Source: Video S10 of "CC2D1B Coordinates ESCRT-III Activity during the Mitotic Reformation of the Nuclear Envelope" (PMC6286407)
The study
The authors deplete CC2D1B, a protein that binds ESCRT-III subunits, in dividing human cells and test what it does while the nuclear envelope reforms. ESCRT-III is membrane-remodelling machinery already known to help seal the new envelope.

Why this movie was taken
It is one of a set following individual ESCRT proteins through mitotic exit. HCT116 cells stably express an ESCRT-III subunit, most likely CHMP2A, joined to GFP by a flexible linker (CHMP2A-L-GFP, green), and H2B-mCherry (chromatin, red-orange). Two clips play one after the other, labelled in the frames: siCtrl (control siRNA), then siCC2D1B (CC2D1B siRNA). Live spinning-disk confocal imaging, 100x objective, one image every 15 s. No clock or scale bar is visible in the frames checked. The authors used the start of cleavage furrow ingression as time zero for measurements.

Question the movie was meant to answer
When and where does the ESCRT-III subunit appear relative to the chromatin and to cell division, and does this differ between control and CC2D1B-depleted cells?

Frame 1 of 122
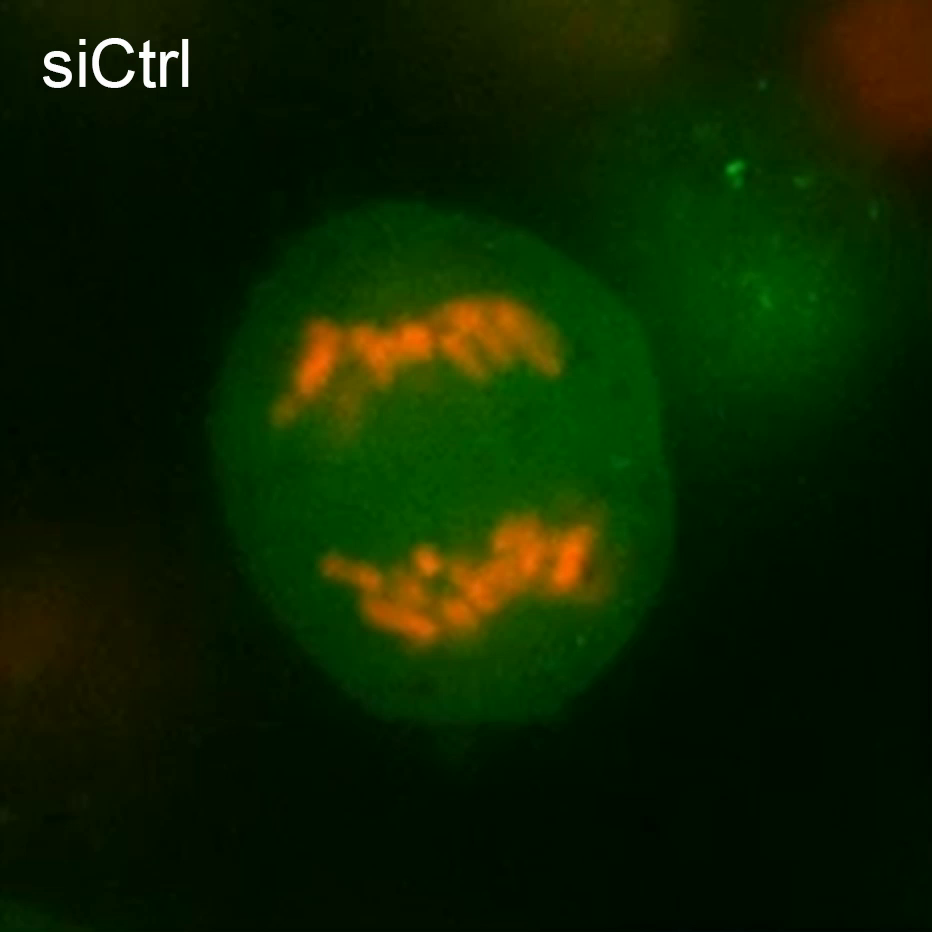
This control HCT116 cell is in anaphase: its sister chromatids have already separated, and the spindle is carrying two matching sets toward opposite poles. H2B-mCherry shows each set as a ragged plate of still-distinct, condensed chromosomes, with some arms trailing toward the midzone. The cell is rounded and its cortex has no clear furrow, so this is before the authors' time zero.

Human cells dismantle the nuclear envelope to divide, then rebuild it from ER membrane that spreads over each chromatin mass. Holes remain, notably where spindle microtubules pass through. Other work shows that ESCRT-III subunits assemble at these holes, where their filaments help constrict and seal the membrane while the ATPase VPS4 remodels them and spindle microtubules are cleared. The same machinery later cuts the bridge between daughters.

Here the tagged subunit, probably CHMP2A, is spread through the cytoplasm with no enrichment on chromatin, as expected of a mostly unassembled, soluble pool. A few small puncta, more obvious in the neighbouring cell, may be endosomal ESCRT-III or aggregates of the fusion protein. The test is when this pool condenses onto chromatin relative to furrowing, and whether losing CC2D1B, which binds ESCRT-III subunits, shifts that timing.

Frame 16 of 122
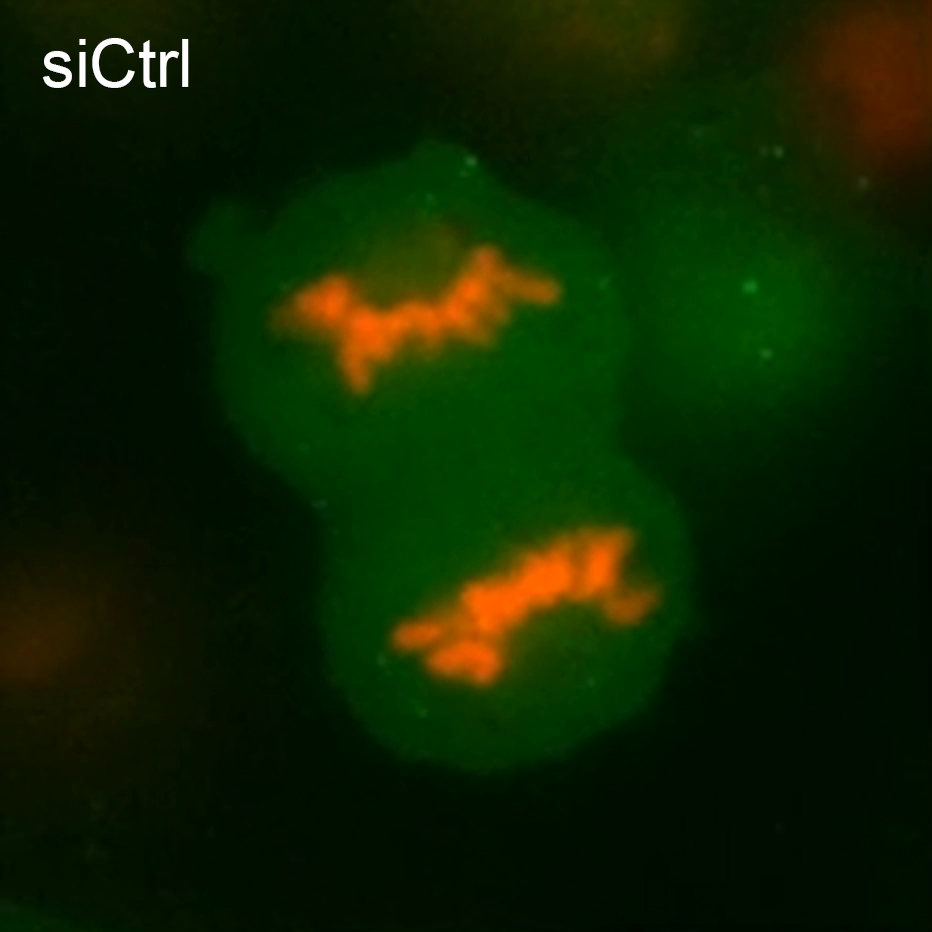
The control cell has entered cytokinesis, but the ESCRT-III subunit has not yet gathered on chromatin. As the cell elongates and the chromatin masses move apart, probably through anaphase B spindle sliding, its equator narrows. The furrow starts on one side at about frames 6–9 and is clear on both by frames 11–13, a contraction presumably driven by RhoA-activated actomyosin. Time zero therefore falls near frames 6–9, about two minutes ago if each frame is one 15 s acquisition. Blebs come and go at the poles, where contractile pressure probably pushes out weaker cortex.

H2B-mCherry shows the chromosomes packing into more continuous masses. Their outer ends, which first trailed toward the midzone, now bend poleward, so each mass cups its spindle pole. Elsewhere, such packing helps membrane enclose one nucleus rather than many.

The GFP fusion stays diffuse, with no foci or rim on chromatin, so early furrowing precedes detectable recruitment in this cell. Membrane may already be arriving, but it is unlabelled.

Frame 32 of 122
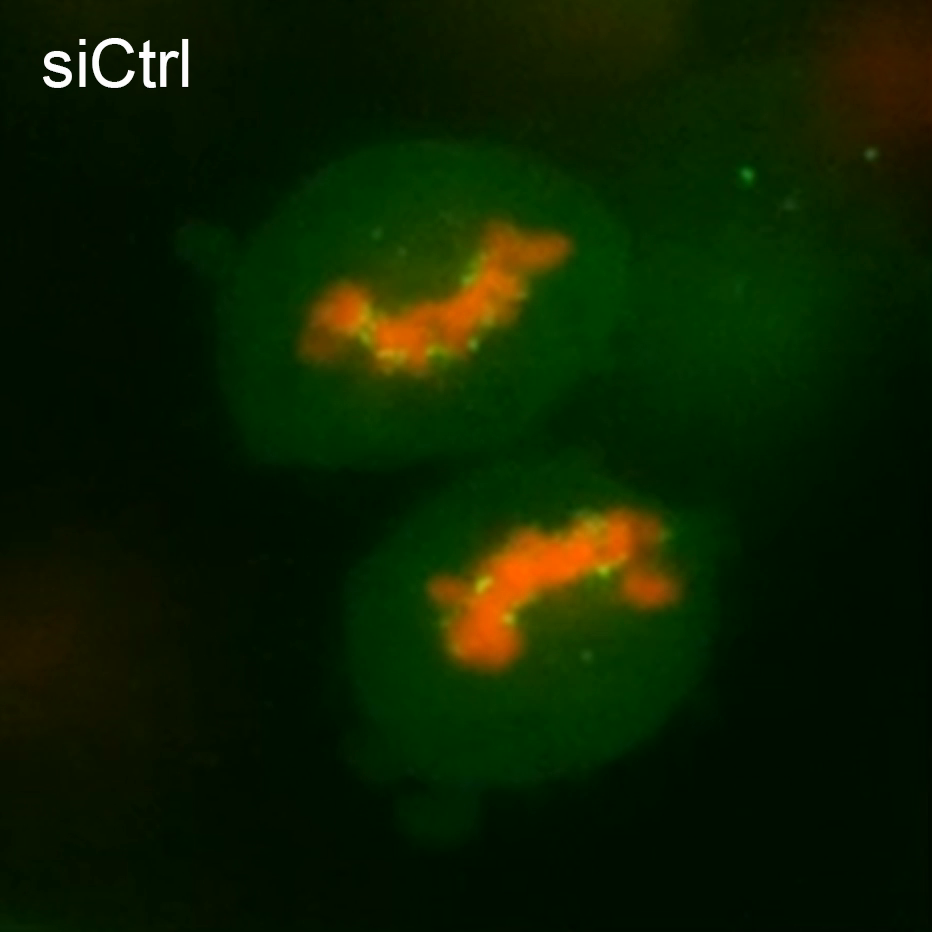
The control daughters have begun the ESCRT-III step of nuclear envelope reformation. Chromatin stays bare through about frame 21, but a short row of puncta appears beside one trailing arm on its midzone side at frame 20, draws together into a streak and meets the chromatin edge by frames 29–30. It may be ESCRT-III on membrane along a microtubule bundle, or passing endosomes. The first foci on chromatin appear around frames 23–24, when the equator has narrowed to about half, so recruitment starts roughly four minutes after furrow onset (at 15 s per frame). It peaks about two minutes later, at frames 29–31. Both daughters respond nearly together, suggesting a shared mitotic-exit cue, probably falling Cdk1 activity; elsewhere, CDK1 phosphorylation of CHMP7 limits its assembly until mitotic exit [PMC8324300].

The subunit forms separate puncta on pole-facing and midzone-facing surfaces, as expected if it assembles at individual membrane holes rather than coating the envelope. By frame 32 foci favour the central chromatin and largely spare the outer lobes, fitting the core regions where spindle microtubules linger in other studies.

The furrow has almost separated the daughters, and no midbody signal is visible in this plane. Chromatin is smoother but still compact.

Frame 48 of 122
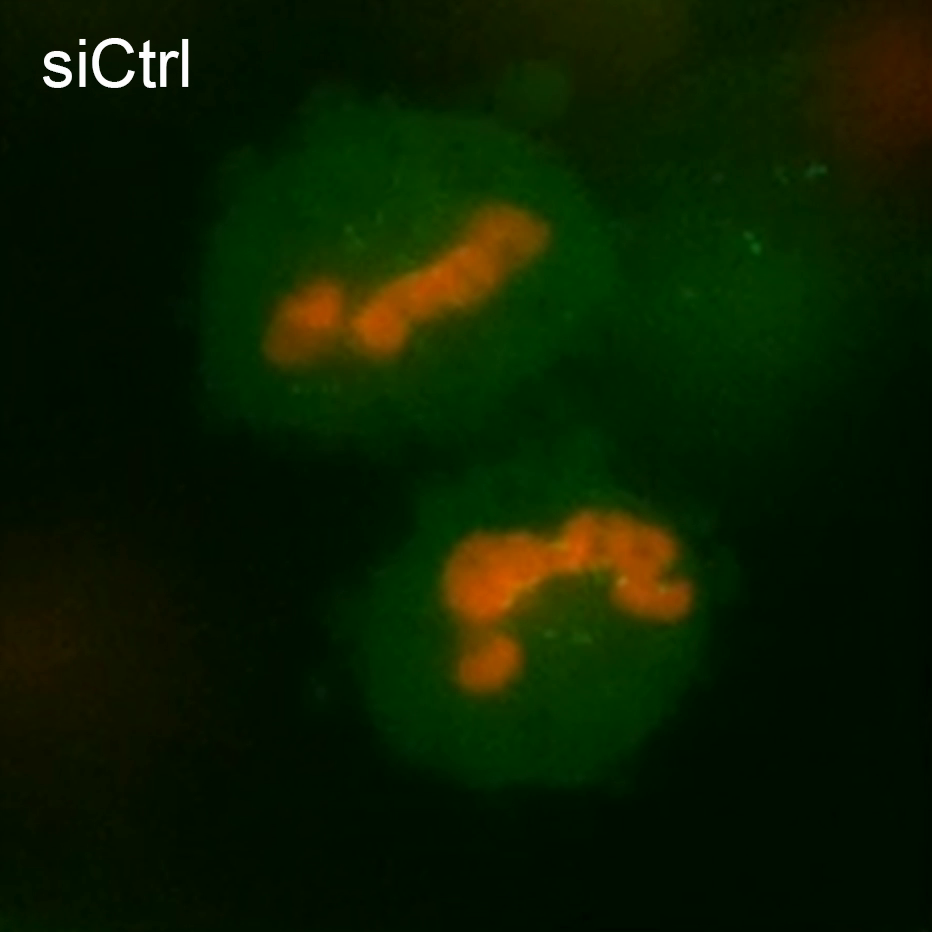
The ESCRT-III subunit is now leaving the control daughters' chromatin, as expected if most holes have been sealed and VPS4 has recycled the filaments, although neither membrane closure nor VPS4 is labelled. Foci stay prominent through about frame 37, lining the pole-facing surface of both masses, then thin out by frames 40–43. The upper daughter loses them first and is nearly clear by frame 45, after about five minutes at 15 s per frame. Its sister fades roughly a minute later and still keeps faint foci on its concave, pole-facing side at frame 48, six minutes after recruitment began. The late sites may be holes where spindle microtubules persist longest.

Bleaching alone is a poor explanation, because the cytoplasmic pool dims little and pole-side puncta, probably endosomes near the centrosome, remain visible.

H2B-mCherry shows smoother, rounder chromatin lobes with dimmer signal, and the lower mass now covers more area, consistent with early decondensation, though bleaching may contribute to the dimming. The gaps between lobes may be bridged outside this plane.

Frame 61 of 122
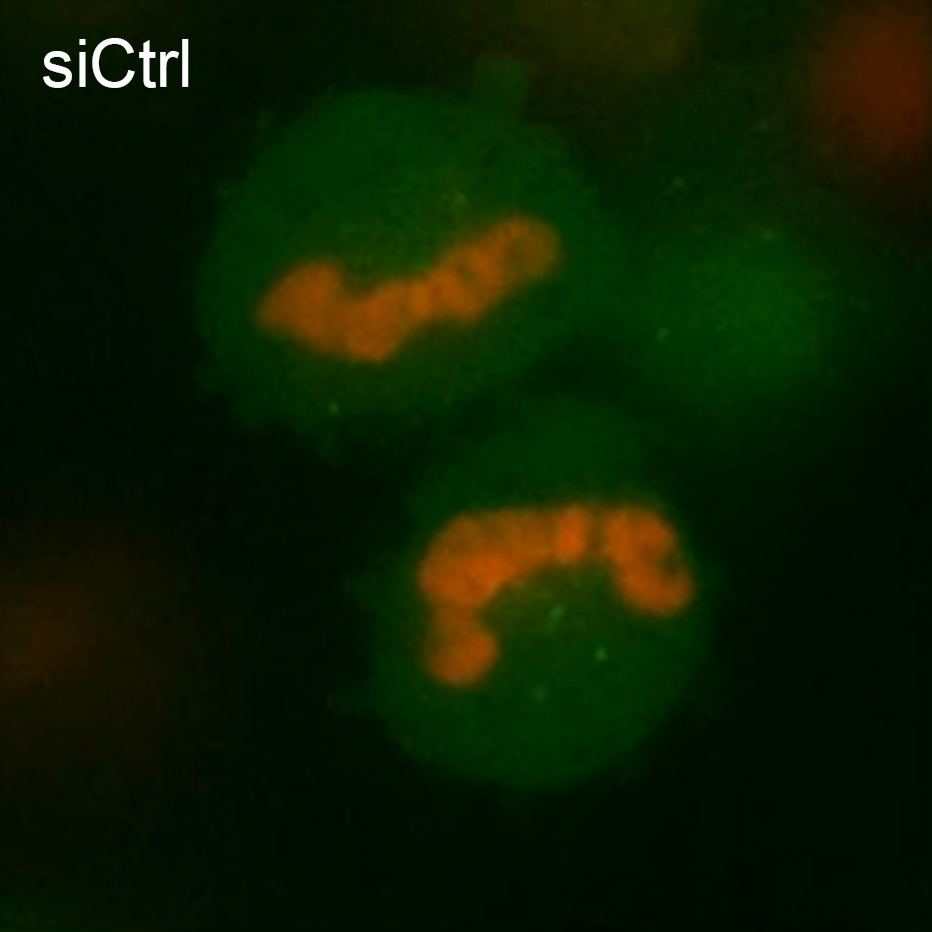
The control daughters have finished the visible ESCRT-III step and are now enlarging their nuclei. The lower daughter's last clear foci, on its concave, pole-facing side, fade by about frames 50–52, with at most a faint trace until frame 57. Clear recruitment therefore lasted about seven minutes there, against about five in the upper daughter. No second wave follows, as expected if the holes are closed, although membrane sealing itself is not seen. The puncta still moving on the pole side are probably endosomal and show that assembled subunit remains detectable.

H2B-mCherry spreads into broader, paler and more mottled lobes, consistent with decondensation; since recruitment peaked, the chromatin in this plane has broadened by roughly 40% in the upper daughter and two thirds in the lower. A sealed envelope normally allows import through nuclear pores to swell the nucleus, probably the driver here. The upper daughter's gap closes around frames 55–57, and the lower daughter's separate lobe joins over about frames 55–61. This favours one lobed nucleus per daughter over separate micronuclei, although chromatin shifting into the focal plane could contribute. No midbody signal is visible in this plane, so abscission cannot be judged.

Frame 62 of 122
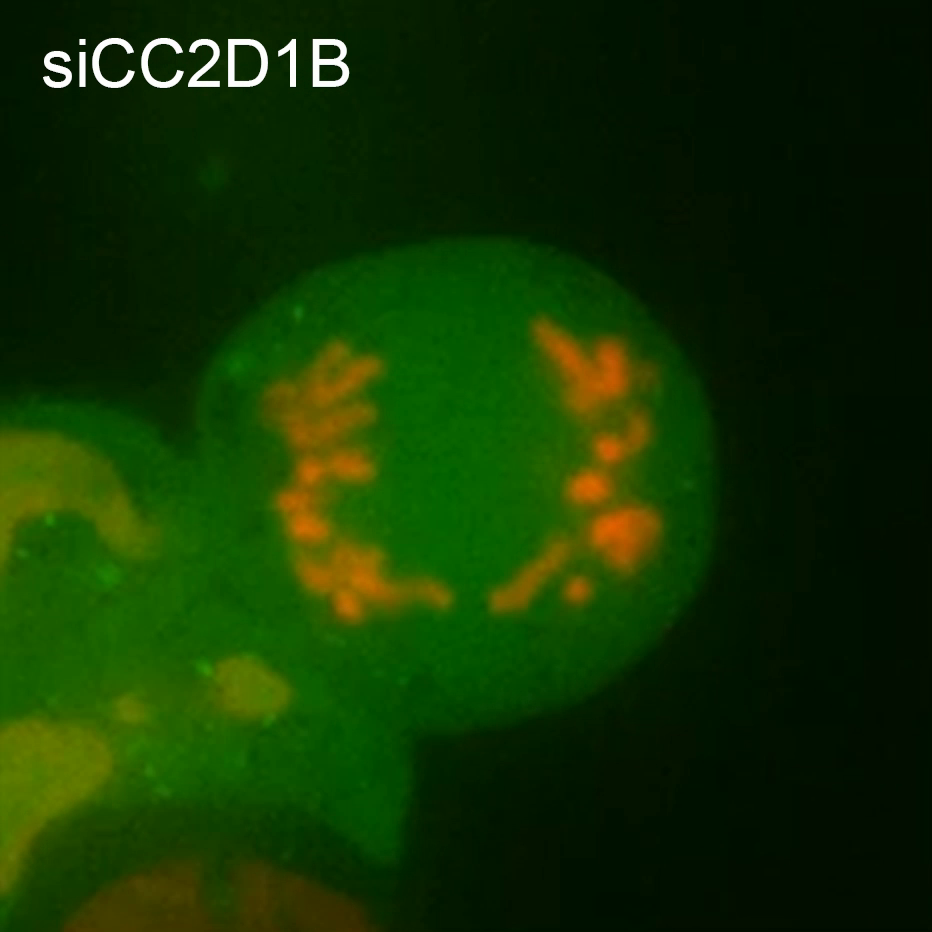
The movie now switches to a different cell, depleted of CC2D1B, which is in anaphase before any clear furrow. Its sister chromatids have separated into two sets, with H2B-mCherry still resolving individual condensed chromosomes. A matching pair of long arms points across the midzone, probably sisters that have just come apart, with no continuous bridge visible in this plane. Chromosome separation can therefore proceed in this cell.

The ESCRT-III subunit remains diffuse and forms no chromatin foci, so it has not been recruited before furrowing. The test is whether foci appear sooner or later than the control's roughly four minutes after furrow onset. Brighter cytoplasm probably reflects higher fusion expression or display scaling.

The adjoining interphase cells contain a curved nucleus and small separate chromatin bodies, with puncta beside the larger body. These could be micronuclei left by an earlier faulty mitosis, or lobes joined outside this plane; one field cannot attribute them to CC2D1B loss.

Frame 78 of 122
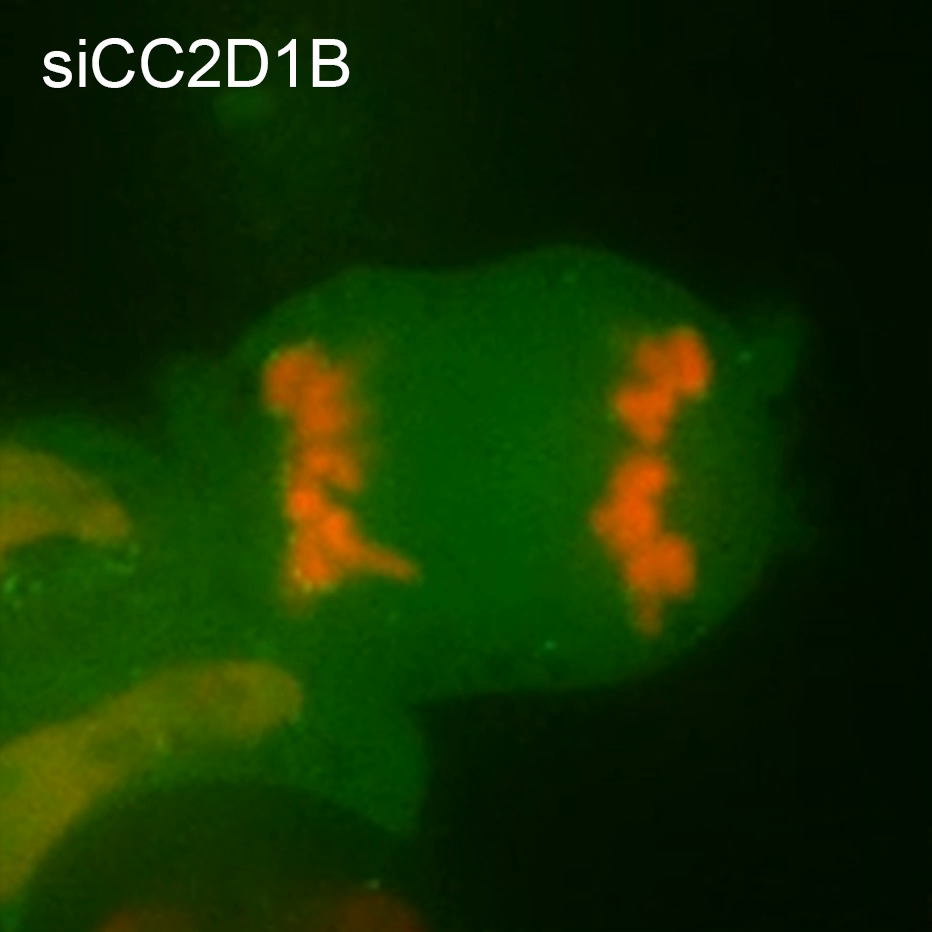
The CC2D1B-depleted cell has begun cytokinesis, and its ESCRT-III subunit is already reaching chromatin. Its upper cortex flattens around frames 70–73 and is clearly indented by frames 75–78. The opposite side is harder to judge where it meets a neighbour. GFP specks appear at the left mass from frames 76–77, along its pole-facing surface and lower edge, and fainter ones on its sister a frame or two later. Recruitment starts about one to two minutes after furrow onset, against roughly four in the control, and the equator has lost only about a tenth of its width, against about half there. Early assembly could mean CC2D1B normally restrains polymerisation. Late furrowing is a strong alternative: timed from a matched chromosome separation in anaphase, foci come at about three and a half minutes against four and a half, so the gap shrinks to about a minute.

H2B-mCherry shows the chromosomes compacting as the masses separate. The right mass's long arm retracts or leaves the plane by frame 75, while a left arm still trails, so foci appear before chromatin is fully gathered.

The neighbour's apparently separate chromatin now runs into a larger nucleus, favouring a lobe joined outside the earlier plane over a micronucleus.

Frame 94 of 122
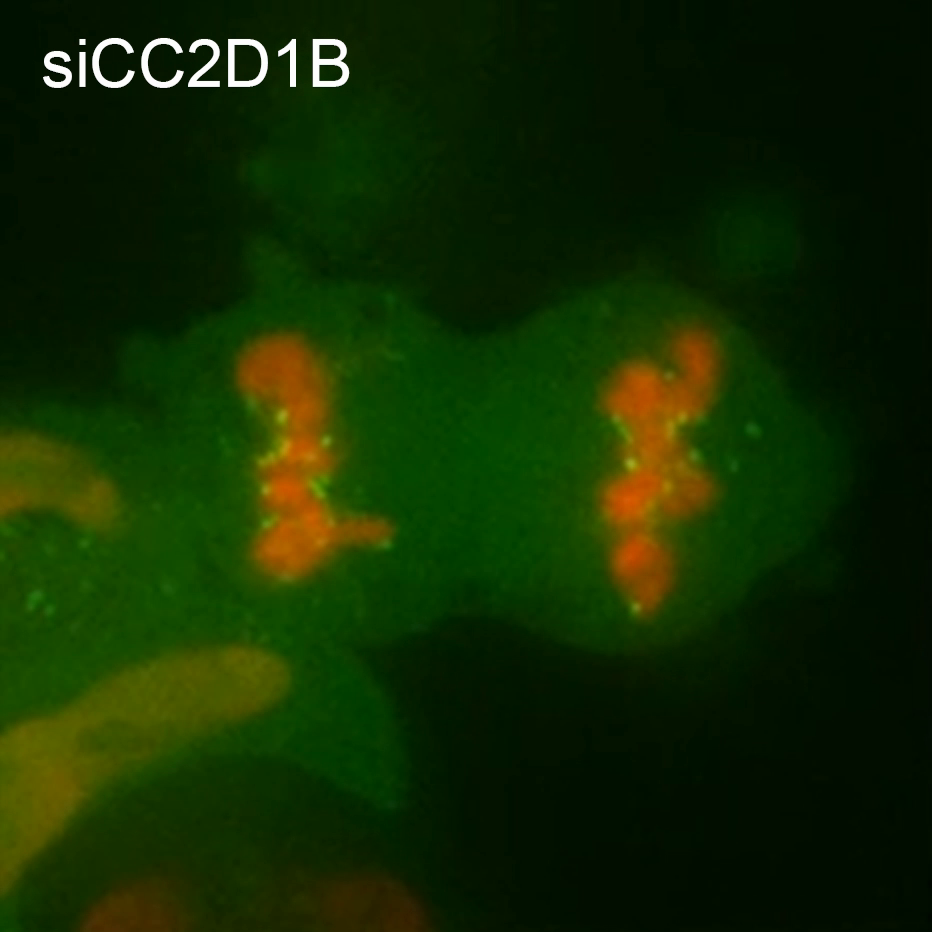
The CC2D1B-depleted cell has fully engaged its ESCRT-III step while its furrow is still wide open. Foci dot both masses by frame 81, strengthen through frames 83–86 and then hold a plateau to frame 94, whereas the control's foci reached a shorter peak and were declining within about two minutes. At frame 94 the equator keeps about three fifths of its width, whereas the control had nearly separated when its foci peaked. Because the furrow itself is late and slow, the offset from furrowing cannot on its own prove premature assembly.

The subunit first dots much of the chromatin edge, including outer lobes. By frames 89–94 it concentrates in central clefts on both faces, some foci forming short streaks, probably where spindle microtubules persist. Targeting to this core therefore survives depletion here.

H2B-mCherry shows smoother, rounder lobes, but one arm still trails toward the midzone, with a focus at its tip from about frame 92. Membrane may be closing around it, though none is labelled.

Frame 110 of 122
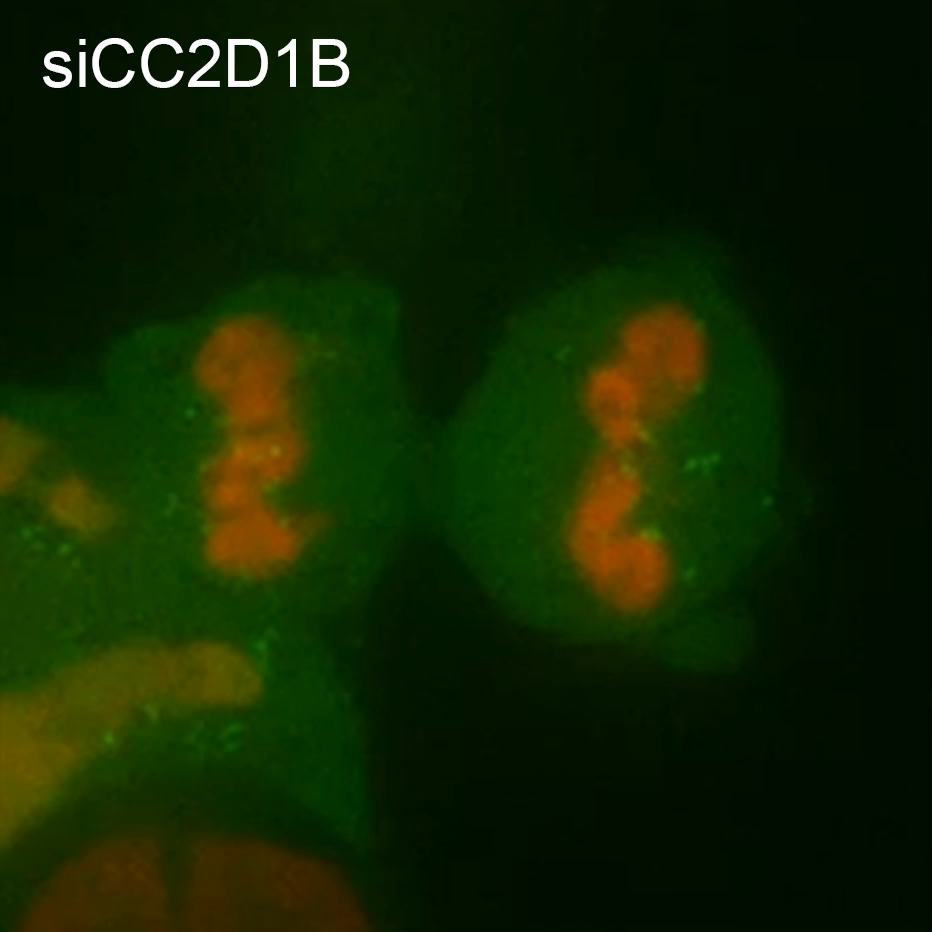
The CC2D1B-depleted daughters are now releasing the ESCRT-III subunit from chromatin as their furrow closes. Foci stay strong in the central clefts through about frame 97, then the left daughter thins first and the right follows about a minute later, by frames 103–105. At frame 110 a few remain in the central clefts of both masses and in a hollow on the right daughter's pole-facing side, sites like those cleared last in the control. Disassembly therefore still works in this cell, presumably through VPS4.

The signal falls to half roughly seven minutes after furrow onset, close to the control's eight. Because recruitment started earlier relative to the furrow, foci stay above half their peak for about four minutes against three, and have already been present for about eight. Early, less productive assembly could explain this, but so could variation between cells. The furrow also takes longer to narrow, so much of the ESCRT-III signal is gone before the daughters nearly separate.

H2B-mCherry shows rounder, dimmer, broadening lobes, consistent with early decondensation. The left trailing arm shortens, having lost its tip focus by about frames 97–98. The right mass thins at its centre, perhaps joined outside this plane. Bright pole-side puncta there move freely and are probably endosomes.

